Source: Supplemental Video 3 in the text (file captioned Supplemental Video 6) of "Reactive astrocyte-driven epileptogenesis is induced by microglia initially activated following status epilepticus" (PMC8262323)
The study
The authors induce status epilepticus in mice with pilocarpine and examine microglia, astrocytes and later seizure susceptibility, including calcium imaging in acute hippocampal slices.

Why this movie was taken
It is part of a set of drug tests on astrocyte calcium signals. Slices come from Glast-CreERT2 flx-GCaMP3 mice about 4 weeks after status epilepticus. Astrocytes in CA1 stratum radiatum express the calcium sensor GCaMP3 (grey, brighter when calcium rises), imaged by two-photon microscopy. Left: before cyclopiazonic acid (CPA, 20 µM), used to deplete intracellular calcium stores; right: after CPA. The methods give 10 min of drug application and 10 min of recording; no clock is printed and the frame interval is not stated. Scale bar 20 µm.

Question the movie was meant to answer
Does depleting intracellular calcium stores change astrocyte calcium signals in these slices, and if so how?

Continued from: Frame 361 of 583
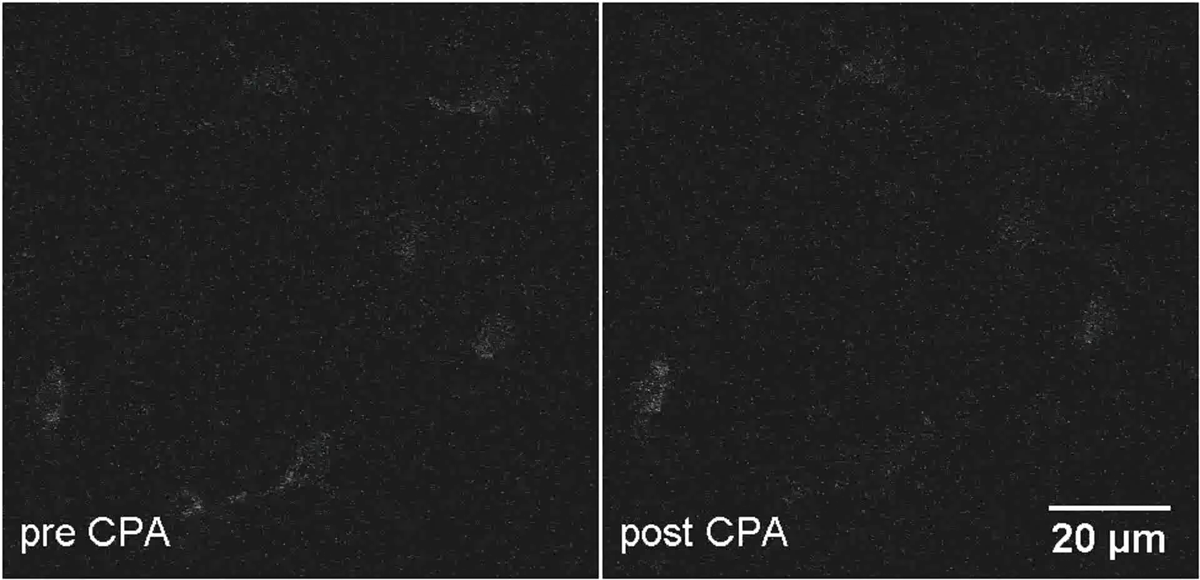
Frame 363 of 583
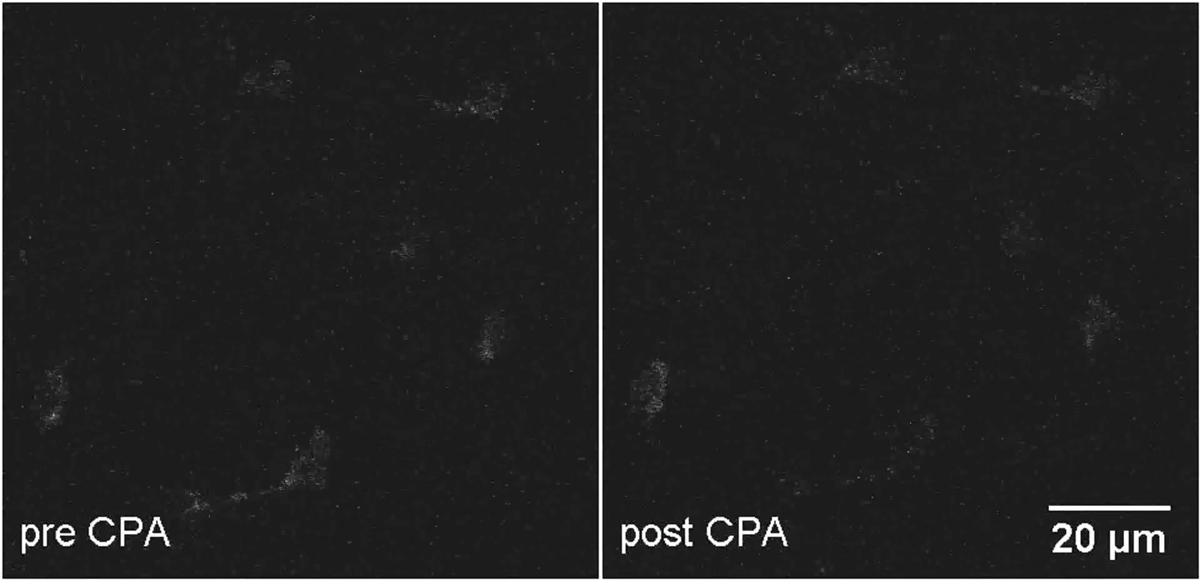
Before CPA, a signal that began at the end of the lower-edge astrocyte's branch is reaching its soma. The branch-end spot is fading from its peak of a few frames ago, the branch between them is raised, and the soma brightens modestly over frames 361–363. That order, tip, branch, soma, fits calcium release spreading inward. It reverses the soma-first order of this cell's first transient, so direction is not fixed in it. The small size of the somatic rise suggests that the signal weakened on the way, perhaps because too little IP3 was present to sustain full release. The left-edge soma has just returned to rest after its own transient.

The dim patches near the upper left edge are still absent at 362 and 363, when the extra grain has cleared. They had therefore ended rather than been hidden.

After CPA, the lower-edge structures are barely visible and show no such rise. The left-edge soma is still a little brighter than before the drug, so its decline from the slow rise is incomplete or its baseline is higher. These opposite offsets argue against a uniform change in resting calcium.

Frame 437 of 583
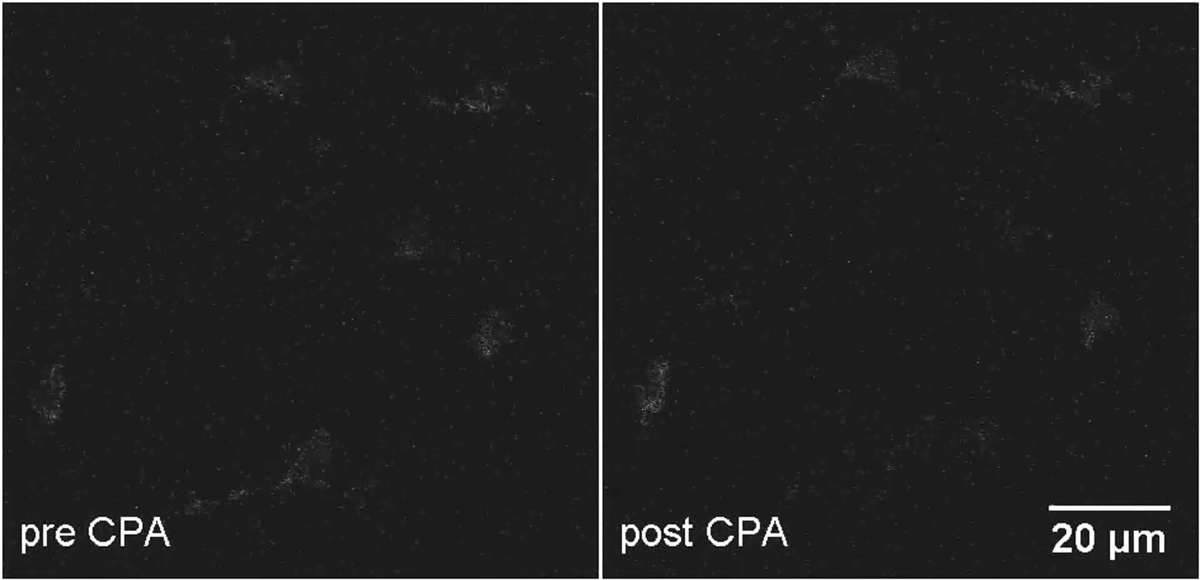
Before CPA, four astrocytes raise calcium one after another. The right-hand soma rises modestly around frames 367–381. The uppermost soma is raised from 390 to 416, with peaks near 395 and 410 and a patch beside it. The lower-edge soma jumps at 408, its branch follows by about 412 and its branch-end spot at 414, so this signal seems to spread outward. The left-edge process is active from about 417, and its soma fires at 425–427. All are near rest by 437. The last three cells lie roughly 45–65 µm apart. Coupling or shared input could link them, but the left-edge cell fired before the lower-edge one around frames 66–77, so there is no fixed route, and independent firing remains possible.

The left-edge process clears with its soma this time, without the earlier plateau. Slow clearance is therefore not a fixed property of that process, which favours an intermittent local source.

After CPA, no soma shows a comparable rise. Weak patches still appear, including one about 10 µm from the lower-edge soma that comes up near 380 and is still visible at 437. Calcium entry, or residual release cleared slowly without SERCA, could sustain it. The contrast strengthens the case that cell-wide transients need filled stores.

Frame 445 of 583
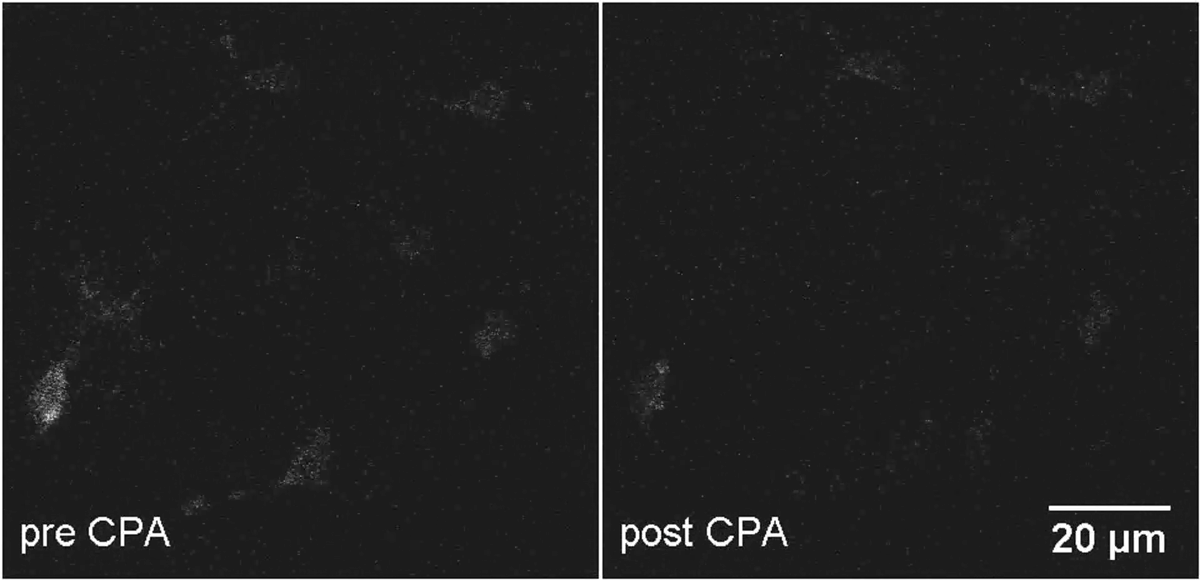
Before CPA, the left-edge astrocyte fires again, starting in its branched process and then its soma, as it did around frames 218, 352 and 420. The process is dark at frame 438 and bright in its outer branches at 440. Signal fills the stretch leading to the soma over 441–442, and the soma brightens sharply at 443–444. Crossing roughly 18 µm in about 4 s (if frames span 10 minutes) fits IP3 receptors recruiting their neighbours, though a delayed response of the soma to the same input is possible. The repeats make a chance order unlikely.

The cell's last somatic peak was at 427, so about 16 s left its store full enough to release again, presumably through SERCA refilling. The lower-edge soma also rises at 439–442 and is easing by 445. It peaks just before the left-edge soma, but with no signal visible between them, so a shared input is as likely as transfer.

After CPA, the left-edge soma stays close to its slightly raised level, and no process-to-soma event appears in any cell.

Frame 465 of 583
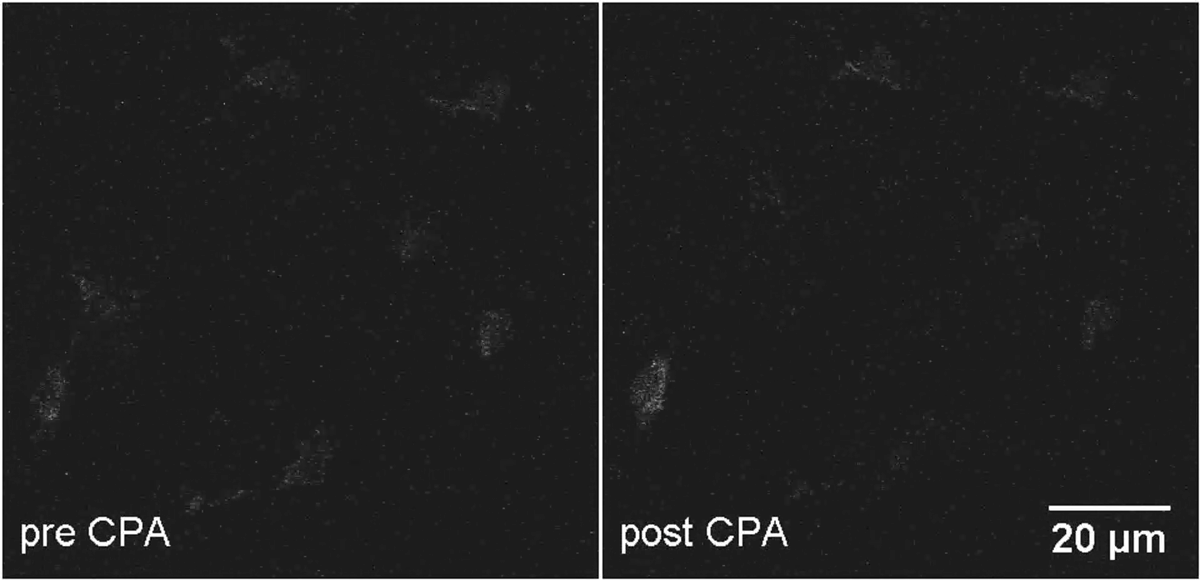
Before CPA, the left-edge astrocyte keeps its soma high, sagging slowly, through about frame 459, then clears it quickly and is near rest by 465, while its process keeps a weak signal. At about 20 s (if frames span 10 minutes), this plateau resembles its earlier large transient, fitting sustained store release that SERCA and extrusion then overtake.

The lower-edge soma dips at 448, fires by 450–453 with a slight rise in its branch, and is nearly back by 457, when the branch-end spot brightens for about five frames. The same soma-then-spot order was seen around 408–414. It could mean slow outward spread or a separate local rise, so process-to-soma travel is not a general rule here.

After CPA, the left-edge soma climbs gradually from about 448 and is clearly bright at 465, without a visible process. Its neighbours do not brighten with it, which makes a general focal shift unlikely. This is its second such rise, and it takes about 15 frames where the same soma needs two or three before the drug. Store-operated entry or incomplete depletion could drive it. Somatic signals therefore survive CPA in at least this cell, and what looks lost so far is the fast process-and-soma event.

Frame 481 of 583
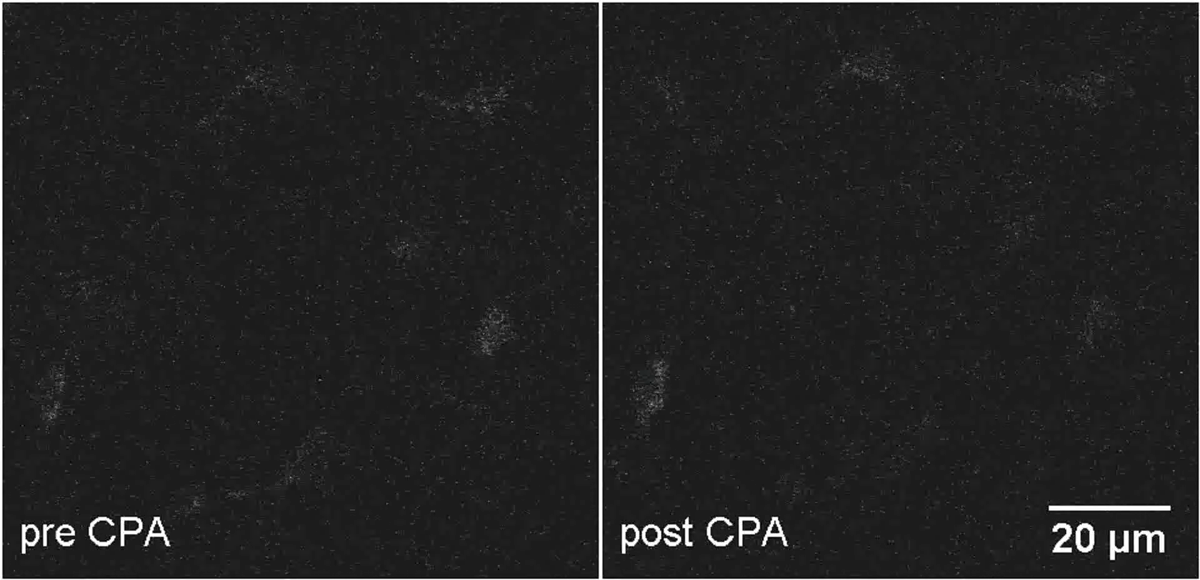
Before CPA, the left-edge astrocyte follows its large transient with a smaller somatic rise. Its process stays weakly active while the soma is near rest; at frame 473 signal faintly links the two, and the soma brightens by 475–476 and is low again by 479–481. Residual process activity may have triggered another release in the soma, and a partly refilled store or less IP3 would explain the smaller size. Independent somatic release is also possible. From about 478 the right-hand soma begins a rise of its own and is clearly brighter by 481.

After CPA, the left-edge soma stays bright through about 470, has lost about half of its rise by 474 and roughly two thirds by 481. Its slow rise is therefore a transient, not a lasting shift in baseline, and with SERCA blocked its calcium presumably leaves mainly by plasma-membrane extrusion. A faint patch also appears about 35 µm from the uppermost soma from about 472 and is still present at 481, probably in another cell's processes, so localized activity continues after CPA. Calcium entry or incomplete store depletion could supply both signals.

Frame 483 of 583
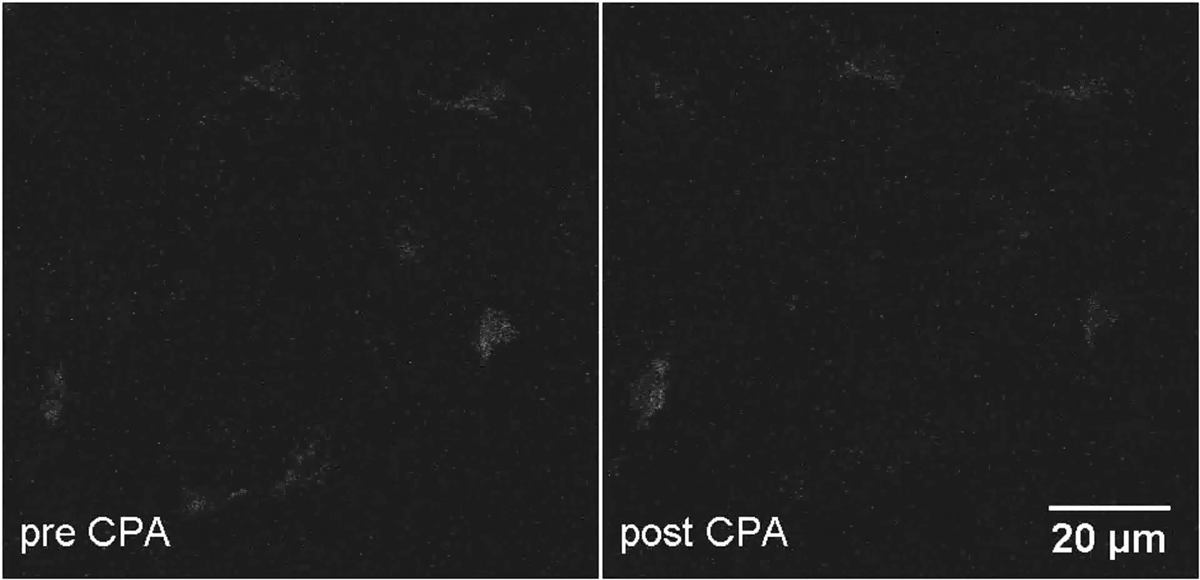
Before CPA, the right-hand astrocyte is in a calcium transient: its soma, rising since about frame 478, is near its peak over these three frames. The rise fills the soma without a visible process signal, so somatic release is the simplest reading, though entry is possible. It is slower and smaller than this cell's first transient around frame 61, which could reflect less IP3 or a less filled store.

The left-edge cell's branched process, still faintly visible in the grainy frame 481, cannot be made out at 482 and 483, while its soma remains low. Its activity has therefore probably ended without triggering another somatic release. The lower-edge cell keeps only its weak resting signal in soma, branch and branch-end spot.

After CPA, the left-edge soma is still brighter than the same cell before the drug and has barely fallen since 481, so its slow rise is not yet fully cleared. That fits calcium removal without SERCA, but continued entry or a higher baseline would look the same. The right-hand soma looks dimmer after CPA largely because the same cell is firing before the drug, so that difference says little about resting calcium.

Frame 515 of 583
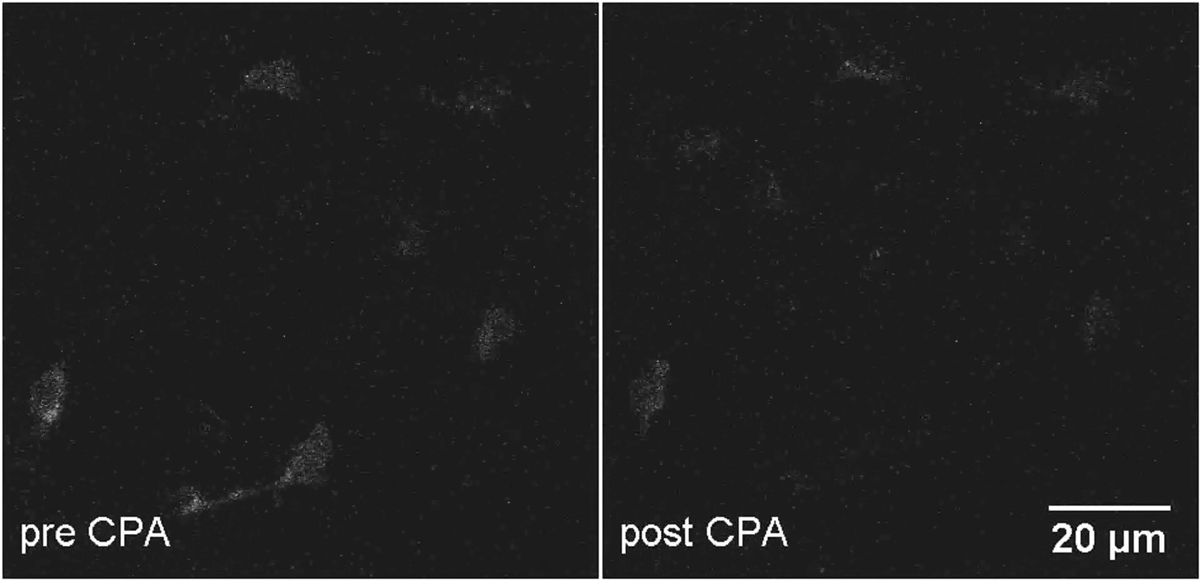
Before CPA, the right-hand soma ends its transient by about frame 494, and then three astrocytes raise calcium within a few frames of each other. The left-edge cell shows faint patches along its process from about 494 and a weak branched signal joined to the soma at 504. Its soma rises only slightly at 508–510, and the main rise starts at 515, when the process is dark. The weak process signal may have primed the soma, but the gap of about ten frames makes this a poorer case for process-to-soma spread than the events at 218 or 440.

The uppermost soma brightens from 507 and peaks at 512, and the lower-edge soma, branch and branch-end spot rise together at 514–515. The right-hand soma is also slightly raised. In the series around frames 390–427 the cells fired many frames apart, so the timing varies. Shared input would fit this near-coincidence better than a fixed relay, though chance remains possible.

After CPA, the left-edge soma returns to its earlier level by about 508, completing a transient of about a minute if frames span 10 minutes. Two weak patches, probably fine processes, are visible about 25–30 µm from the uppermost soma at 515, one already faint at 494. Local activity persists, but no cell joins process and soma in a fast event.

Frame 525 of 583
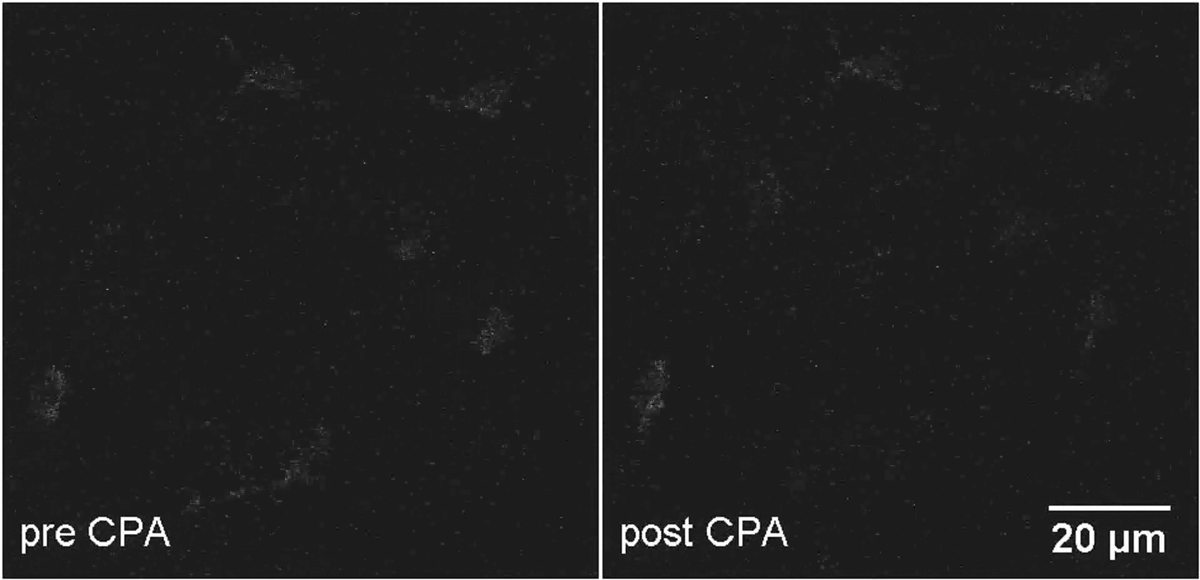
Before CPA, the three active astrocytes all clear their calcium within about ten frames. The left-edge soma is still rising at 515, peaks at 517, is down by half at 519 and is near rest by 523–525. Its process stays dark throughout, so this transient runs its main course within the soma. The uppermost soma fades by about 520. The lower-edge soma, branch and branch-end spot, which rose together, also dim together, mostly by 518–520, without the lingering signal seen in one earlier event.

The left-edge soma's fall takes about 7 s if frames span 10 minutes. After CPA, the same soma took about 10 s to lose half of its slow rise and some 40 s to lose all of it. That contrast fits SERCA doing much of the fast clearance, although continued entry after CPA would also slow the fall.

After CPA, the left-edge soma holds a modest, nearly steady signal. One of the two weak patches fades by about 523–525, while the other is still faintly visible at 525. No soma fires.

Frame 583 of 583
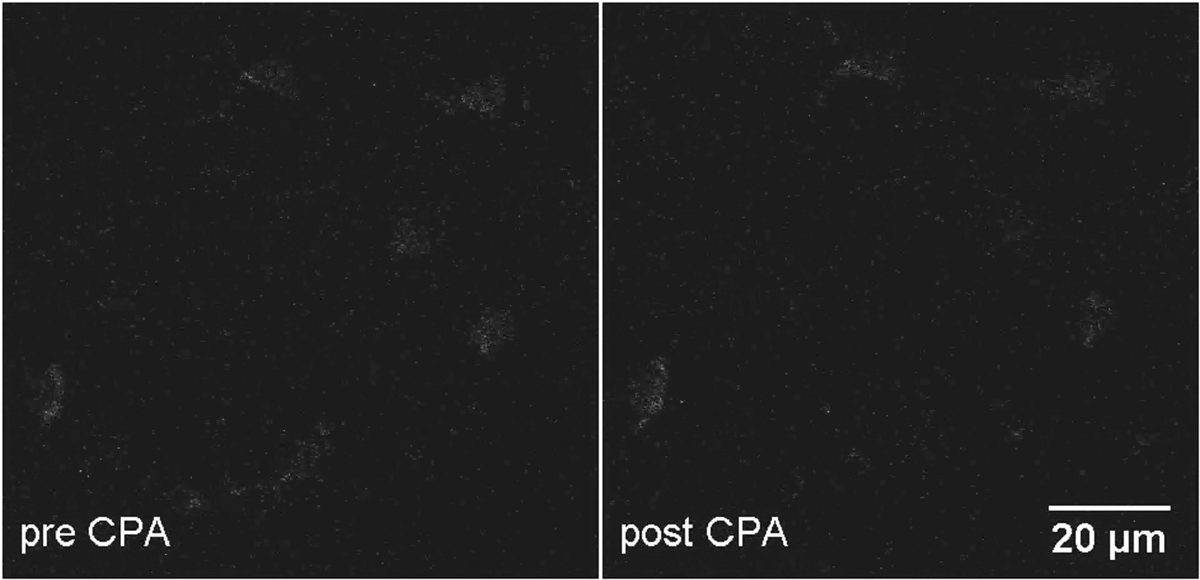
Before CPA, the astrocytes end the recording with a cluster of somatic transients. The uppermost soma is raised around frames 553–566. The left-edge soma fires at 558–560 with a second bump near 565, and again at 573–577; neither rise is preceded by a clear signal in its process, which stays near rest. Process-first onset is therefore common in this cell but not required, and release can start in or near the soma. The lower-edge cell's branch and branch-end spot brighten alone around 533–535; its soma and branch later rise together and peak at 567. The right-hand soma is slightly raised over 560–577. Shared input could explain the grouping, though chance remains possible. All are near rest at 583.

After CPA, the left-edge soma holds its modest signal, and faint patches come and go away from the somata, for instance around 533 and 572.

Over the whole recording, CPA removes the fast somatic and process-and-soma events but spares weak, local or slow signals, probably from calcium entry or incomplete depletion. In mice lacking IP3R2, too, astrocytes keep small, sporadic transients [PMC12293227]. Most large astrocyte transients here thus appear to need filled stores, although one slice without a vehicle control cannot exclude rundown.

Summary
Astrocytes in CA1 stratum radiatum keep resting calcium low and raise it in separate, self-limited transients. In astrocytes generally, IP3 receptors release calcium from the endoplasmic reticulum, SERCA refills that store, and calcium also enters across the plasma membrane.

Before CPA, four of the six visible somata fire repeatedly. The lower-edge astrocyte peaks near frames 77, 90, 171–191, 303, 410, 441, 452, 515 and 567, with a small rise at 363. The left-edge astrocyte peaks near 66, 226, 356, 427, 445, 476, 517, 560 and 575, and shows process-only activity near 135. The uppermost cell fires near 30, 125, 172, 264, 395–410, 512 and 560, and the right-hand cell near 61, 373 and 484. Large left-edge events last about 16–20 s (if the frames span 10 minutes). Rises sometimes cluster (57–90, 505–520, 553–577), but no field-wide wave appears, and the other two somata stay near rest.

After CPA, no cell shows a fast somatic rise or one joining process and soma. Local patches still come and go (197, 231–293, 301, 380–437, 472–530), the lower-edge cell's branch end brightens near 294, and the left-edge soma rises slowly twice, near 316 and 465.

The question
Yes, in this field: after CPA, the large, fast transients that fill soma and process are lost, while weaker local signals and slow somatic rises remain. The number of separate rises is about the same (73 before, 70 after by one threshold), but the stronger ones fall from 35 to 8. Most large events therefore probably need filled stores, and the remainder probably reflects calcium entry or incomplete depletion. Small, sporadic transients also persist in mice lacking IP3R2 [PMC12293227].

The movie answers the question partly. The clearest evidence is the repeated firing of four somata before CPA, against two slow rises in one soma after it. Resting signal shifts in different directions in different cells, and the field drifts by about 2 µm during the recording before CPA and somewhat less after it, so no uniform change in resting calcium can be claimed. One slice, no vehicle control and no store measurement leave rundown possible. In the paper's tetrodotoxin movie, also a before-and-after recording, strong rises are as common after the drug, so rundown is not inevitable, although that is another slice.

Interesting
1. The left-edge astrocyte repeatedly raises calcium in its process before its soma (60–66, 218–221, 352–356, 417–427, 440–444), but not at 558 or 573. The process may often be the trigger zone, with IP3 receptors carrying release inward, as described for hippocampal astrocytes in awake mice [PMC11089000]. I am fairly confident of the order, less of the cause. The lower-edge cell goes both ways: branch end before soma at 357–363, soma before branch end at 77–80, 408–414 and 450–459. Faster imaging with local IP3 uncaging in process or soma would test it.

2. After CPA, the left-edge soma still rises, over about 15 frames instead of two or three, and takes about 10 s to lose half of the rise and some 40 s to lose all of it, against about 7 s in all for its fall at 517–524 before the drug. Store-operated entry and slower removal without SERCA could both contribute. My confidence is moderate, from one cell. Removing external calcium or blocking Orai channels should abolish the rise if entry drives it.

3. Processes can act without their somata. Before CPA, the left-edge process stays active for about 50 s (238–287) after its soma reaches rest, but clears promptly after 356 and 427, and the lower-edge branch end pulses from 200 to 283 while its soma stays near rest. An intermittent local source, such as a microdomain near active synapses or a vessel, could explain this. My confidence is low to moderate. Tetrodotoxin, receptor blockers or IP3R2-deficient astrocytes could separate the sources.

